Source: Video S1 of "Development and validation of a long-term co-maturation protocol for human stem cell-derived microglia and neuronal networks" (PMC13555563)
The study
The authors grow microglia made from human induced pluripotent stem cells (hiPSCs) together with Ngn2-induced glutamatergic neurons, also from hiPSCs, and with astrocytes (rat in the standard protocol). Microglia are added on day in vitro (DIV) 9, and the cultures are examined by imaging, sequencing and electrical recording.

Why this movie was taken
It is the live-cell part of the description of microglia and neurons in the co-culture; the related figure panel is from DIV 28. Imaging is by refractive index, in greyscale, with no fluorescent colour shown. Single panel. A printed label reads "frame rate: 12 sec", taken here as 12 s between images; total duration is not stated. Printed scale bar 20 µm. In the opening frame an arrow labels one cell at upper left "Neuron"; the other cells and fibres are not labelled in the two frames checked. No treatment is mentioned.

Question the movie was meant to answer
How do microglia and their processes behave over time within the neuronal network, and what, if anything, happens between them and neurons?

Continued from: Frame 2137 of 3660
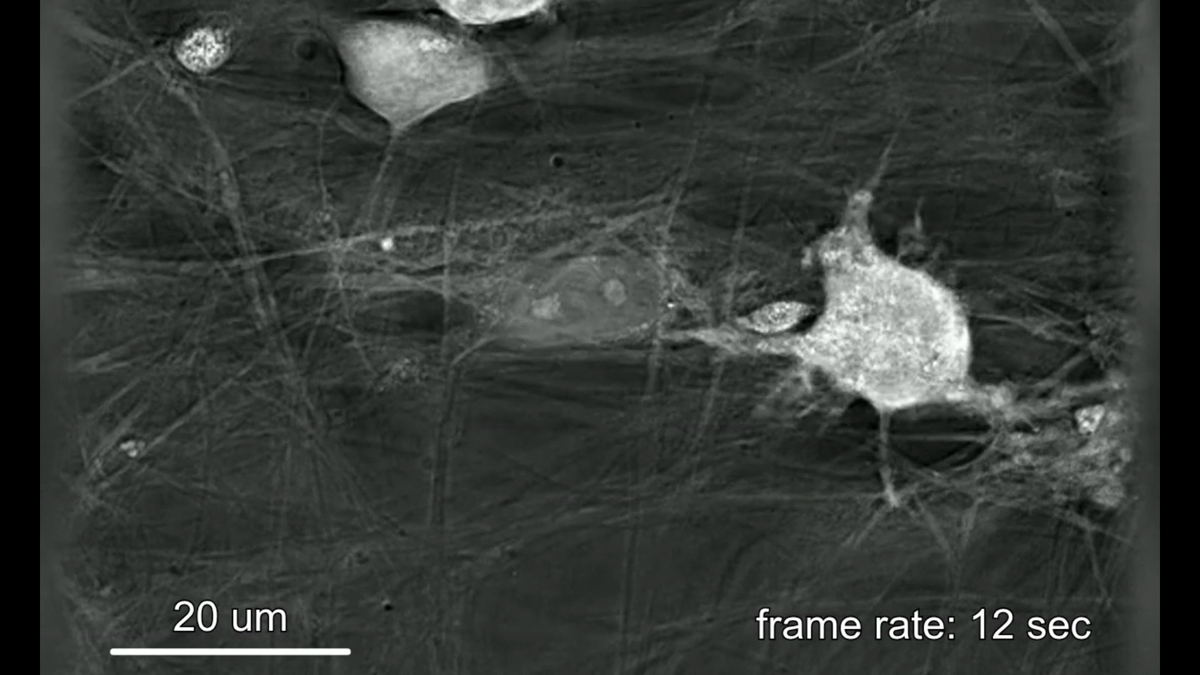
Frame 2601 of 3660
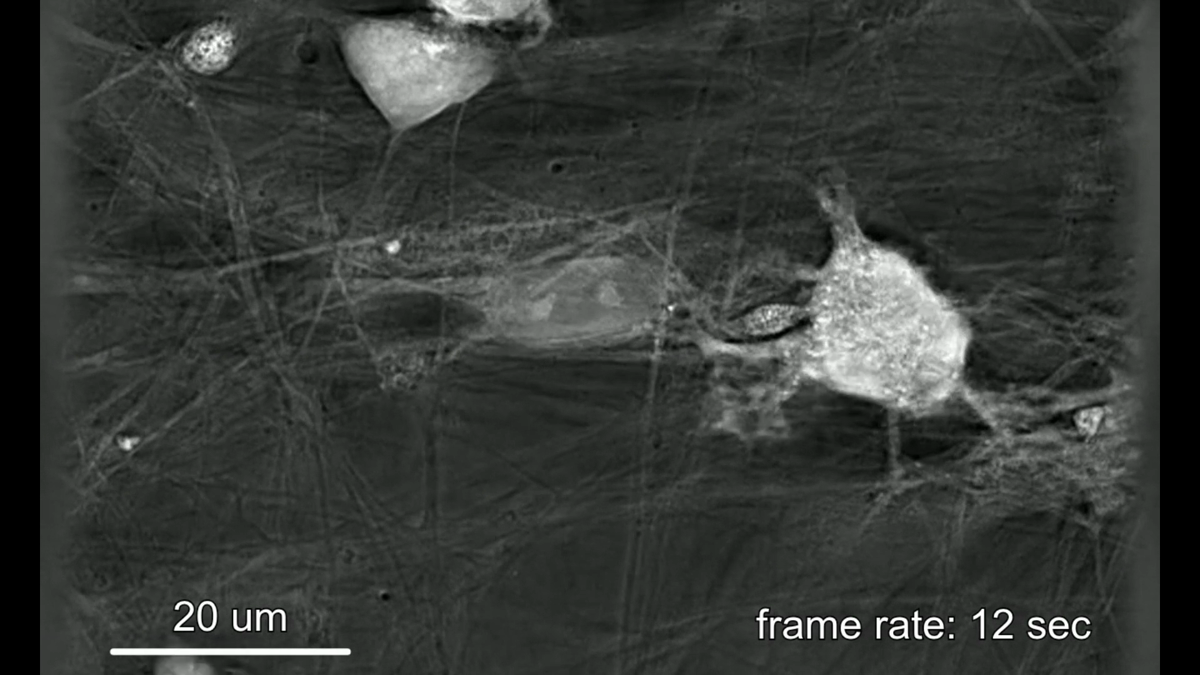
The microglial cell goes through repeated withdrawal and regrowth, rebuilding its arms along old paths while its soma shifts only slightly toward the upper fibres. There the spike frays into a lacy, granular tuft and the soma rounds up, leaving a faint strand. A much broader plume of granular, ruffled cytoplasm then bursts out and collapses, before cytoplasm with bright granules refills the same side and a straight, tapered arm emerges, later shortening to a blunt, branched one. So a large protrusion can fail before a later one holds. The granules are probably endolysosomes or lipid droplets, though focus may make them clearer.

The stalk to the lower bundle briefly gives way to a ruffled clump beneath the soma, then reappears faintly at the same site, so a lasting tether is likely but not continuously visible. The astrocyte-side arm thins, and late in the interval a new lacy sheet spreads below it.

The granular oval body stays whole despite repeated contact with the soma. The dense cell beside the labelled neuron extends a ragged fringe again, and the neuron stays intact. Far from it, another dense cell briefly reaches in from the lower edge; its identity is unknown.

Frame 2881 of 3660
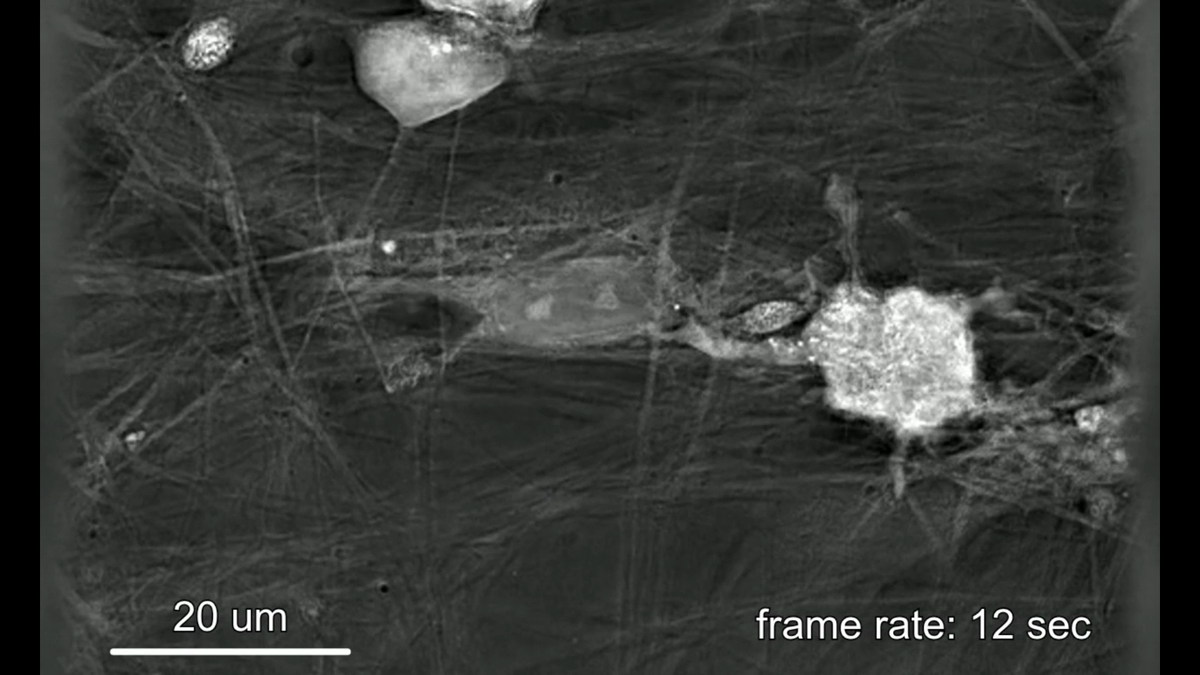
The microglial cell fills its lower arm first, empties it, then fills two other arms at once and drains both. It compacts and withdraws the lacy sheet below the astrocyte-side arm and rounds up, so that sheet was a brief probe; its whole edge then becomes ragged, probably a burst of actin ruffling, and the stalk to the lower bundle thickens into a broad, branched arm. That arm thins as a lacy column toward the upper fibres becomes a broad, fringed lobe with the soma bulging into it, again with exploration before filling. The astrocyte-side arm throws out a brief straight spike and widens at the same time. The soma's signal falls by about a sixth as these two lobes swell and recovers as they shrink, so here the soma probably supplies them with cytoplasm.

Both lobes then shrink to narrow strands, the upper one bulb-tipped, and a short stalk returns at the old lower site. Cortical contraction probably drives this return, while persistent adhesions preserve the paths.

The granular oval body survives another close contact. The labelled neuron rounds slightly but stays intact, with the dense cell still at its upper edge.

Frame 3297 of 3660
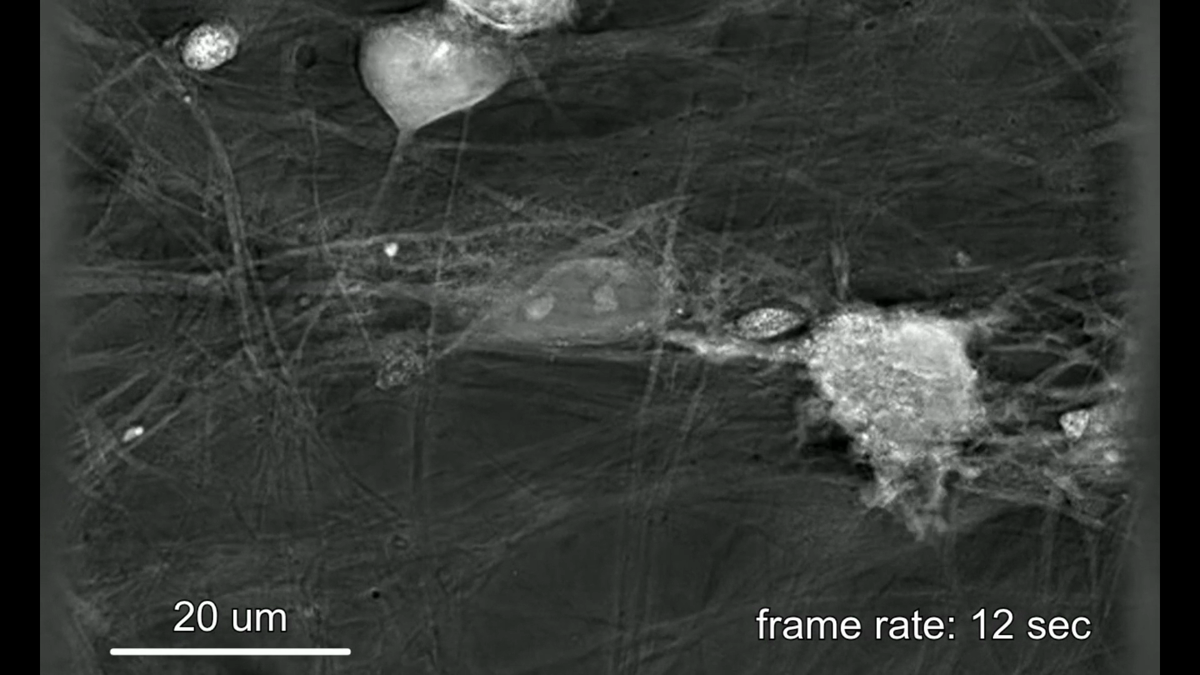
The microglial cell dips toward the lower bundle, sends its cytoplasm toward the astrocyte, takes it back, and then probes the lower bundle again. The soma first rounds and touches down briefly, then turns angular with inward-curving edges between pointed arms, as expected if cortical tension pulls against a few adhesions. A broad granular lobe next fills the astrocyte-side path and drains to a strand as the soma becomes nearly smooth, probably through actomyosin contraction. Finally the base spreads into lacy fingers over the old stalk site, probably by renewed actin ruffling. The order fits cytoplasm moving in turn to different sides, but the movie does not show that one arm feeds another.

The upper process stays in place through these swings but ends as a faint stub. On the lower bundle beside the soma, diffuse material gathers into a compact round body and then shrinks; it could be a retracting microglial tip or part of the bundle, and no uptake is seen.

The granular oval body is overlapped by the lobe and emerges whole. The labelled neuron regains a teardrop shape and stays intact while the dense cell shifts along its upper edge; neither shows engulfment.

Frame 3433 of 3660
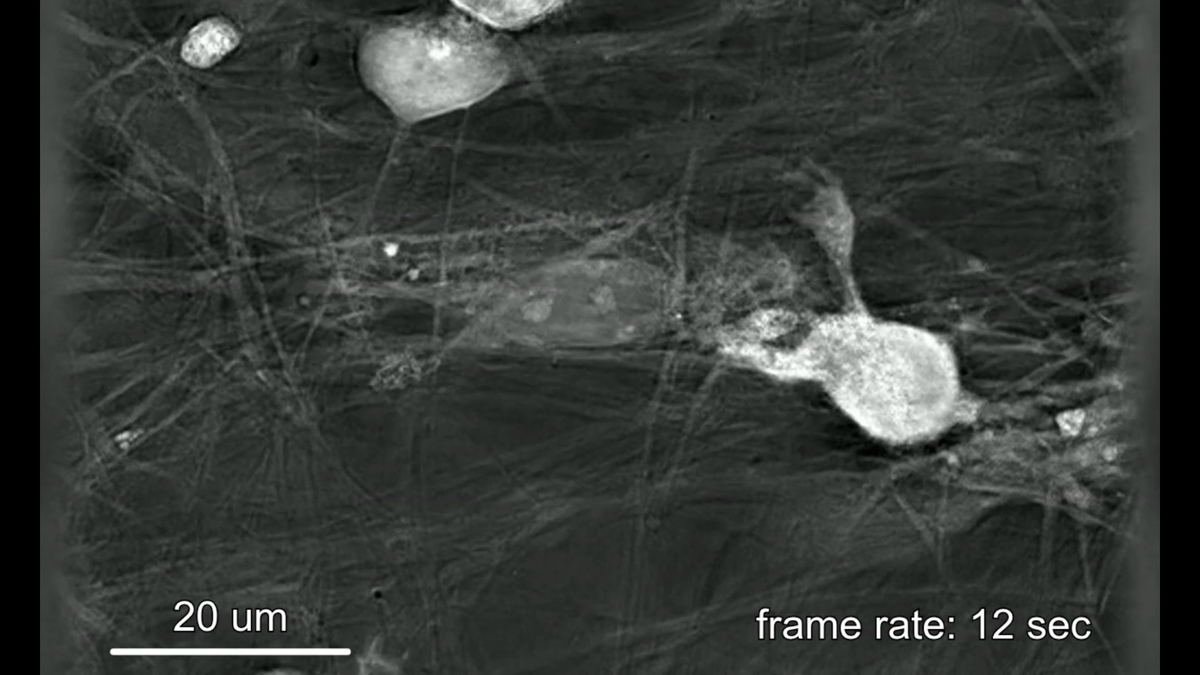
The microglial cell abandons its probe toward the lower bundle and shifts its reach to the opposite side. The fingers shorten first and the base draws up into a blunt point, then a smooth curve. As the soma becomes smoother and denser-looking, the whole cell's outline shrinks from about 180 to 145 µm²; cortical actomyosin is probably contracting it and driving some cytoplasm into the remaining arms, though focus may add to the brightness.

Toward the upper fibres, the stub extends into a rod, collapses to a small forked tuft, then regrows as a long arm with a narrow neck and a broad, frayed end. That end is probably actin-rich, exploring beyond a thin shaft. The astrocyte-side strand refills late as a thick lobe, so two arms again grow together.

Beside that lobe, granular projections appear around the oval body, which now looks partly bordered by microglial cytoplasm. Wrapping or simple overlap could explain this; it remains distinct, so uptake is unproven. The labelled neuron stays intact.

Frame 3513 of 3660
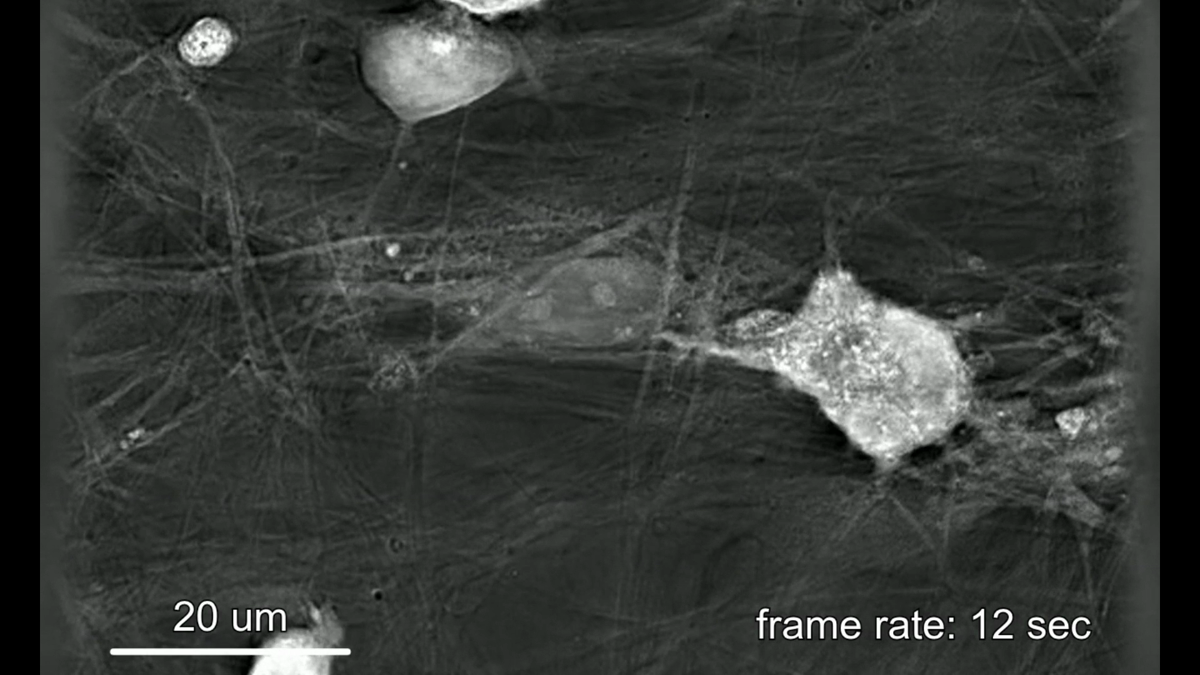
The microglial cell draws its arms back into the soma and spreads, reversing the earlier contraction: its outline grows from about 145 to 185 µm². The arm toward the upper fibres loses its frayed end first, becomes a bulb on a short stalk, then a thin spike that fades while the soma rises into a cone at its base. The astrocyte-side lobe merges into a broad wedge, then thins to a strand still reaching the astrocyte's margin, as expected if adhesion holds its tip. Returning cytoplasm may contribute to the spread, but the gain in outline also needs the cell to flatten or more of it to enter the imaged plane.

As the soma broadens, many bright granules, probably endolysosomes or lipid droplets, gather beside a smoother, rounded region that may be the nucleus. Flattening probably reveals them, though focus may contribute. Its base forms a point with short threads at the old stalk site, renewing that probe weakly.

The granular oval body re-emerges distinct, so the possible wrapping did not lead to visible uptake. The labelled neuron stays intact. The dense, ragged-fringed cell at the lower edge, possibly another microglial cell, comes further into view, far from it.

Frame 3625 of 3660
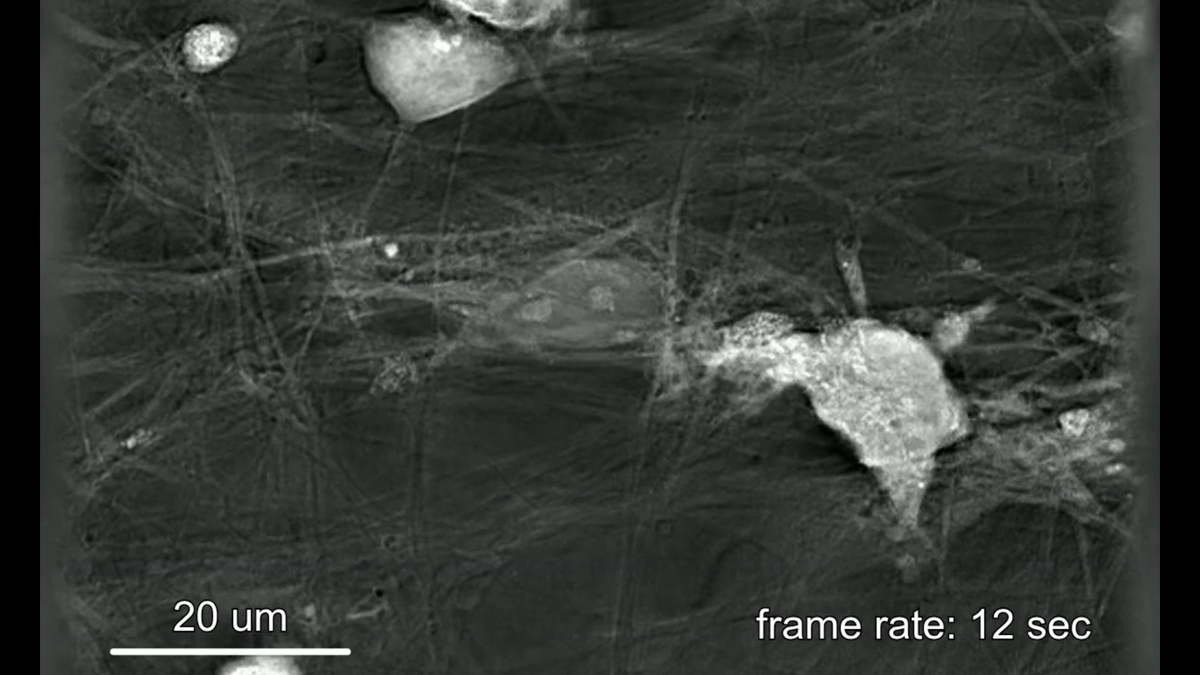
The microglial cell rebuilds its arm toward the lower bundle, this time with the order clear: thin membrane explores first and cytoplasm fills in behind. A faint, curled fringe appears below the soma, spreads into lacy loops and compacts into a ring-like tip. Granular cytoplasm then enters from the soma and forms a solid, tapered arm. The loops are probably actin-driven ruffles; in other macrophages such folds can close to take up fluid, but no closure is resolved here.

The upper process frays at its tip, straightens into a rod and shortens, while a branched arm sprouts on the side away from the astrocyte and ends as a bulb on a thin link. The astrocyte-side strand refills as a broad, frayed lobe. The soma narrows as these arms fill, so it probably supplies some of their cytoplasm, but the whole outline also rises to about 200 µm² before falling back, so spreading contributes.

The granular oval body stays distinct beside that lobe. The labelled neuron remains intact as the dense cell shows more of its ragged fringe along the upper edge. The lower-edge cell briefly raises a spike, then largely leaves view.

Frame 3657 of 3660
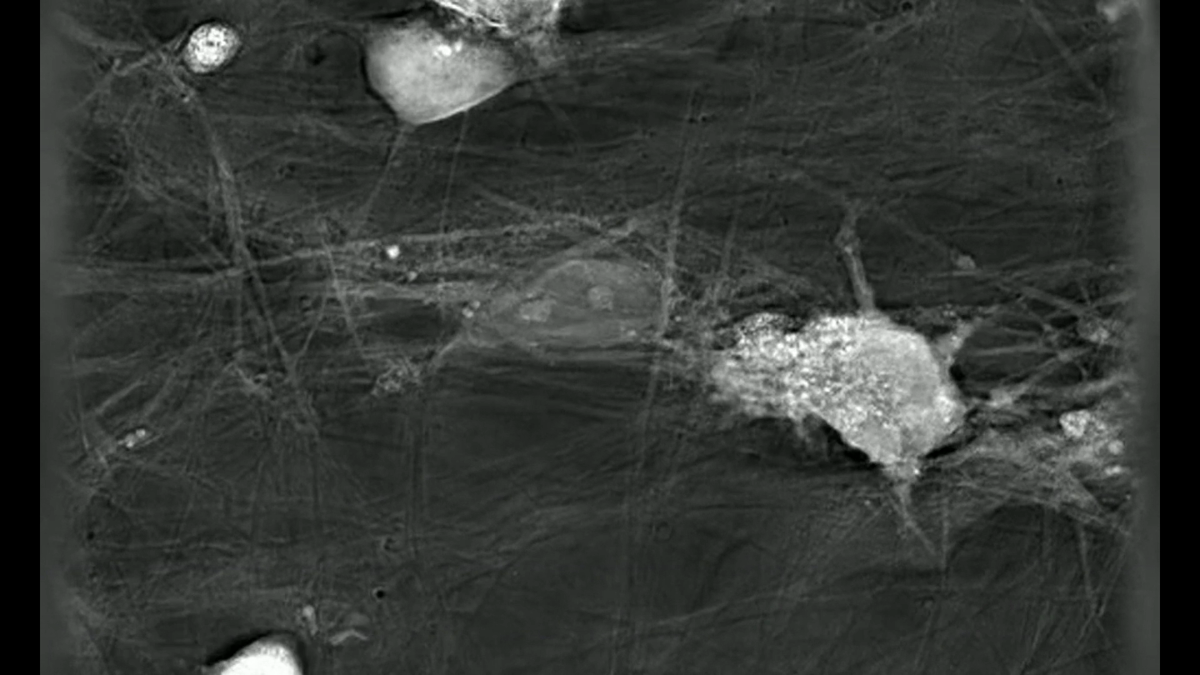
The microglial cell drains its newly built lower arm and spreads its cell body toward the astrocyte. Its outlined area stays near 180 µm² during this short exchange, which fits cytoplasm moving from one side to another, though only a few images cover it. The lower arm loses its frayed tip, then thins to a thread still pointing at the fibres, so cytoplasmic filling did not stabilise it; its shaft probably outlasts the retraction through adhesion. On the astrocyte side, a bright patch briefly appears at the astrocyte's margin and fades, then the narrow, frayed lobe broadens into the soma with short fingers along its underside. Granules fill this widened part, leaving a smoother, rounded region opposite that may be the nucleus.

The upper process persists with a small branched tip, while the bulb on the far side shrinks to a thin arm. The granular oval body is pressed or overlapped by the lobe but remains discernible. The labelled neuron stays intact beneath the dense cell, and the lower-edge cell shows more of itself again. The movie ends supporting sustained, anchored surveillance among neurites, without demonstrating synaptic contact or engulfment.

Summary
The microglial cell surveys the network from a nearly fixed post by rebuilding its processes, while human neurons, their neurites and an astrocyte form the scaffold. The file repeats and blends images: it holds about 380 different ones, so at 12 s each it covers roughly 75 min, provided no acquired images were left out. Times below use that scale.

From the start it extends and withdraws processes in different directions. By about 20 min (frame 985) it is a compact soma with tapered arms. At about 32 min cytoplasm fills the slender arm to the astrocyte's margin; this arm drains and refills repeatedly. At about 41 min (frame 1969) a footed stalk again reaches the lower fibre bundle. At about 58 min upper and astrocyte-side lobes swell together as the lower arm empties. At about 68 min (frame 3297) the base spreads into lacy fingers at the bundle, which soon retract. By frame 3657 the cell has spread toward the astrocyte.

Thin protrusions often precede cytoplasmic filling, probably through actin growth, with adhesion holding paths and actomyosin contraction draining them. The arms do not consistently fill at one another's expense, and the cell's outline itself swells and shrinks. The labelled neuron's soma stays intact but rounds and moves.

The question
The movie answers this partly. It clearly shows that microglial processes are highly dynamic among neurites while the soma stays within about 5 µm of its starting place, and that they return to the same fibres (frames 1, 985, 1969, 3297 and 3657). This agrees with other hiPSC-derived microglia co-cultured with motor neurons, which remodelled their ramifications within an hour and mostly kept their territories (PMC9308778). Contact with the lower bundle is likely, because footed stalks repeatedly end on it, but overlap in depth cannot be fully excluded and the fibres are not individually identified.

The followed microglial cell does not visibly reach the labelled neuron's soma. A dense cell repeatedly moves in and out of view at that soma's upper edge, but its identity is unproven. No engulfment is resolved. Much of the fibre mesh fades during the first third, probably through a focus shift, so neurite loss cannot be judged. Synaptic contact, pruning and effects on neuronal activity are not answered.

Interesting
1. *Reused paths.* The microglial cell rebuilds arms along the same few routes throughout the movie. Lasting adhesions, or attractive neurites, could mark them. I am confident of the reuse, not the cause. Imaging labelled membrane, actin and synapses, then blocking integrins, P2RY12 or neuronal firing, would separate these.

2. *A displaced neuron.* The labelled soma begins with an arched link to a dense, mottled oval body about 5 µm long. The link fades, the soma rounds, and it shifts roughly 6–8 µm away from that body, which stays nearly still. It could be migrating, pulled by its remaining neurites or moved by the dense cell above it. The shift is clear; its driver is not, and focus may exaggerate the loss of the link. Microglial markers, cultures without microglia, laser cuts and myosin inhibition would help.

3. *A spared granular body.* The oval body beside the microglial cell survives close contact or overlap for the whole movie. It may be living or lack "eat-me" signals, or lie at another depth. Its persistence is fairly certain; its identity is unknown. Membrane dyes, annexin V and 3D imaging would test this, with pH-sensitive beads checking phagocytic ability.

